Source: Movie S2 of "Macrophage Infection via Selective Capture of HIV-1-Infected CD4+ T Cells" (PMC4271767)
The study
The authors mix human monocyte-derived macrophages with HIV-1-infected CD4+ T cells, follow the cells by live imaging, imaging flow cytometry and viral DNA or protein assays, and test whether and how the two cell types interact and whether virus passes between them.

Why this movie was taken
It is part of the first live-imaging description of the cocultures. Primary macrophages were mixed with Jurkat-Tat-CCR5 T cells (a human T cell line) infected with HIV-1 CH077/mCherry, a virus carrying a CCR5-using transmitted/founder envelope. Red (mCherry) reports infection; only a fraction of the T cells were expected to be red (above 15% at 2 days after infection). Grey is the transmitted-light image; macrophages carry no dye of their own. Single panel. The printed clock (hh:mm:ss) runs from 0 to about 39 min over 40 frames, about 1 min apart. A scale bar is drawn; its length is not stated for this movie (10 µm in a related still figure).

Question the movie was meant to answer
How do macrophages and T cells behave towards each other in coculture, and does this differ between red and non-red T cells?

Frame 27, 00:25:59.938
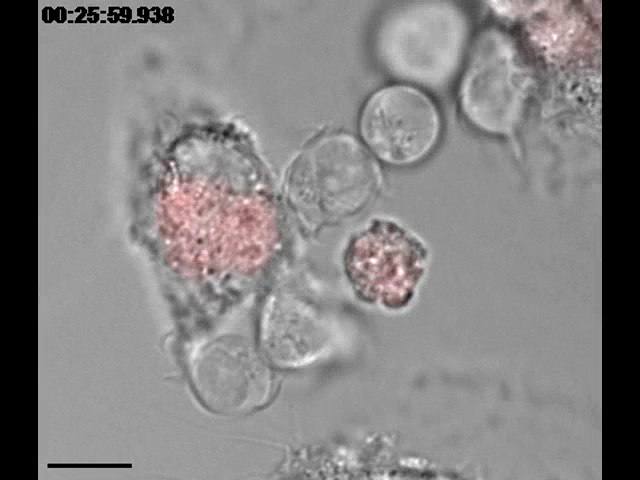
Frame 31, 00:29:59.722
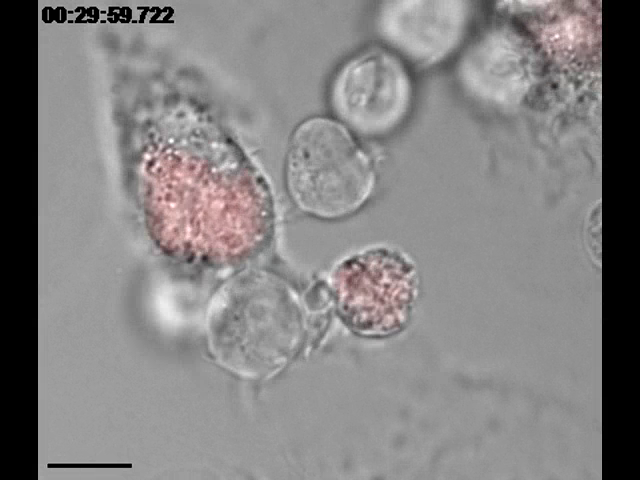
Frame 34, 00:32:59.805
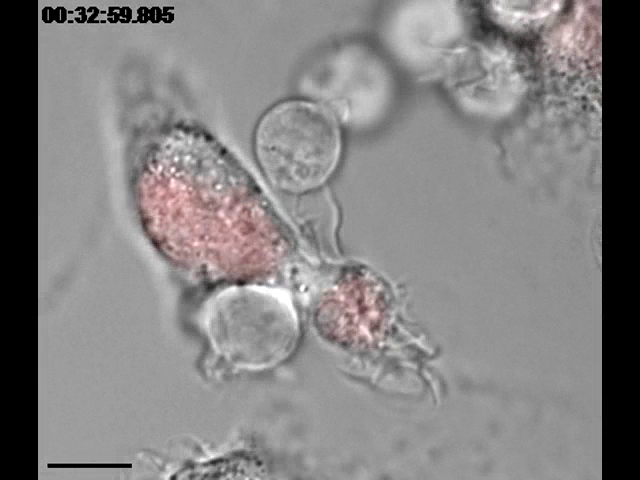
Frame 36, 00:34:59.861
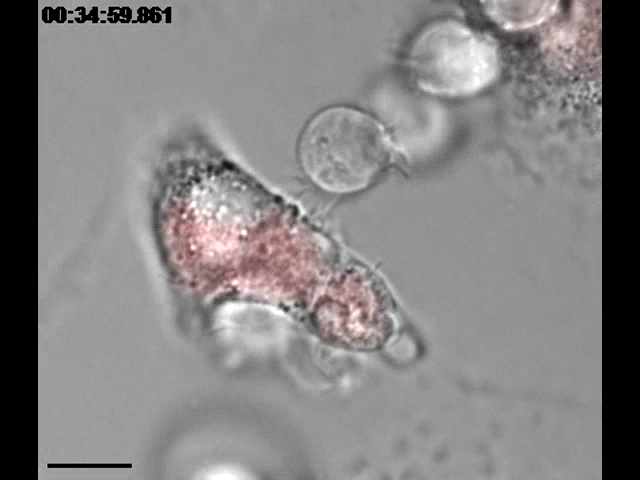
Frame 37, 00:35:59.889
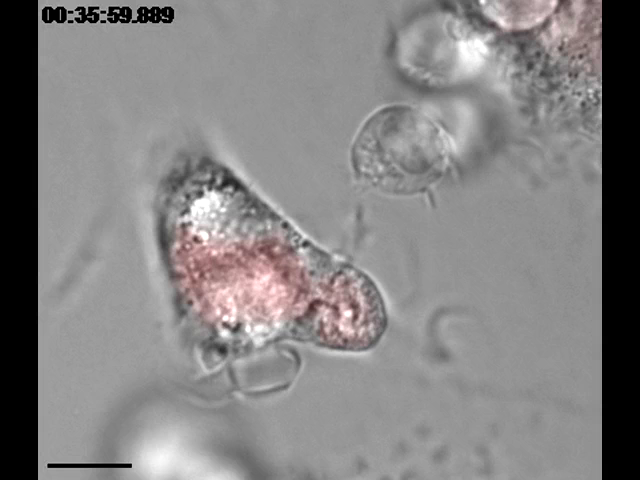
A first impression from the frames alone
Macrophage bypasses a touching unlabelled T cell to capture a more distant mCherry-positive cell. Seen: the unlabelled T cell is pressed against the macrophage, yet a thin process follows its border and widens into an arm to the compact mCherry-positive cell. A rim encloses that target by frames 36-37, and the unlabelled cell is still outlined outside at frame 35. This is a comparison within one macrophage at one time, and simple proximity would predict the opposite choice. Established: phagocytes extend actin-driven cups toward engaged ligands. Inference: a local cue on the target (phosphatidylserine, loss of CD47, Env, stiffness) or a soluble cue guided the arm. Infection and the target's stressed look cannot be separated here.

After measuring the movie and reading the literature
Macrophage takes a red cell, leaves touching neighbour
In one event, a human macrophage reached across a gap and wrapped a shrunken HIV-infected T cell while an unlabelled T cell resting against it was not taken in at that time; the source paper reports this preference in general, and nothing here shows that the target was sensed from a distance.

What could not be tested comes first. The movie has no membrane dye, death marker or infection marker for unlabelled cells, so the cue, the owner of the earliest membrane loops, and whether unlabelled means uninfected are all open. The event is one of one.

The event is real. At frame 28 an unlabelled T cell lies against the lower flank of a macrophage that already holds red material, and a compact red cell stands off to the right. The red-to-red gap falls from 94 px (frame 29) to 22 px (frame 35), then the areas merge. Bare background remains on the line between them in frames 29-31 and none from 32. From frame 32 the bridge is broad and continuous with the macrophage; by frames 36-37 a smooth rim surrounds the red cell. The unlabelled cell has no red signal and is outlined outside at frame 35.

The wording needs trimming. The arm crosses an open gap between two unlabelled cells and only skirts the lower one. The red cell itself moved 36 px inward. The unlabelled cell may be partly cupped before it leaves focus.

Counts are small. This macrophage took 2 of 2 red cells that came close. Of about three unlabelled cells touching it, one is certainly outside at the end, one probably, and one is lost from view. Movie S1 gives one clear repeat, and two touching unlabelled cells stay outside. Some measurements go against simple stories: the compact red cell was 36 px away at frame 18 and left for over ten minutes; in S1 the third green cell waited long after apparent contact, and an unlabelled blebbing cell was not taken. Neither contact, label nor visible dying is quickly sufficient alone.

I favour random ruffling followed by recognition on touch (78%), over distant guidance (10%), chance (8%) and fusion (4%).

The source paper already says macrophages ignored apparently healthy uninfected T cells, cites this movie, and counts the preference at roughly 10- to 50-fold. It leaves the recognition signal open. The nearest other work is a bead study in which one macrophage took a marked cluster and left a touching unmarked bead; fly macrophages reach out for corpses. Lower CD47 or death after 7-10 days of infection are possible cues, not shown here.

Verdict: a clear single example of a reported preference. Only its geometry is undescribed in what I read. A membrane dye, annexin V and faster 3D imaging would show whether the arm starts before contact.

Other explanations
Distant guidance by a soluble cue: about 0.10. For: the arm points at the target. Against: near contact at frames 17-19 without capture; the target moved inward; loops or blebs span part of the gap in frames 30-31. Needs a membrane dye and faster imaging; not tested.
Chance, a drifting target meeting a ruffle, no choice: about 0.08 for this event. For: target displacement; only 1 event. Against: frames 7-14 and 1 S1 event went the same way, and the paper's many-cell counts.
HIV Env-driven fusion: about 0.04. For: known between infected T cells and macrophages. Against: the red cell stays compact and outlined to frame 40; only about 3 min follow enclosure, so late fusion is untested.
Arm owned by the unlabelled cell or target blebs: possible for frames 30-31; unlikely from 32, when the bridge is broad and continuous with the macrophage, with granules in its neck by frame 34. Overlap at different heights: not excluded; the three cells share focus in frames 30-34.

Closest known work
Nearest: PMC4271767, the source (opened): same cells and preference, counted in nine donors. Left as new: only the geometry of one event, an arm to a separated red cell while an unlabelled cell touches.
PMC11596049 (opened, passages): one macrophage takes an IgG-coated bead cluster and leaves an uncoated bead touching it at the same time. Same choice; beads and antibody instead of cells.
PMC7262594 (opened, passages): fly macrophages envelop corpses with lamellipods or reach out with filopods under confinement. Same reaching; no healthy-neighbour choice in the passages read.
PMC8406190 (opened, passages): HIV Vpu lowers CD47 and raises uptake of infected T cells. A possible cue; uptake assays, not arms, in the passages read.
PMC10067447 (opened, passages): dying infected T cells mainly phagocytosed, living ones mainly fuse.
PMC12402336 (not opened, abstract only): dendrite-like pseudopods widen search radius for bacteria.
PMC7612538 (opened; the word search gave no match, so nothing drawn from it).

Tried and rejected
Texture profile as proof of membrane ownership: reads filled in several earlier frames too, so kept only for dating the last closure. Repeated or static frames: none in the main movie (9-15 grey levels between frames). Red in the unlabelled cell: none. Movie S3 as test: no touching choice. Contact census by eye: done, but 1 of about 3 unlabelled cells is lost and 1 only probable, so no capture rate or statistic is given. 'No unlabelled cell was engulfed' as a firm claim: withdrawn to 'none seen being engulfed'. Dying as the sole cue: not kept, given the blebbing unlabelled cell left in S1.

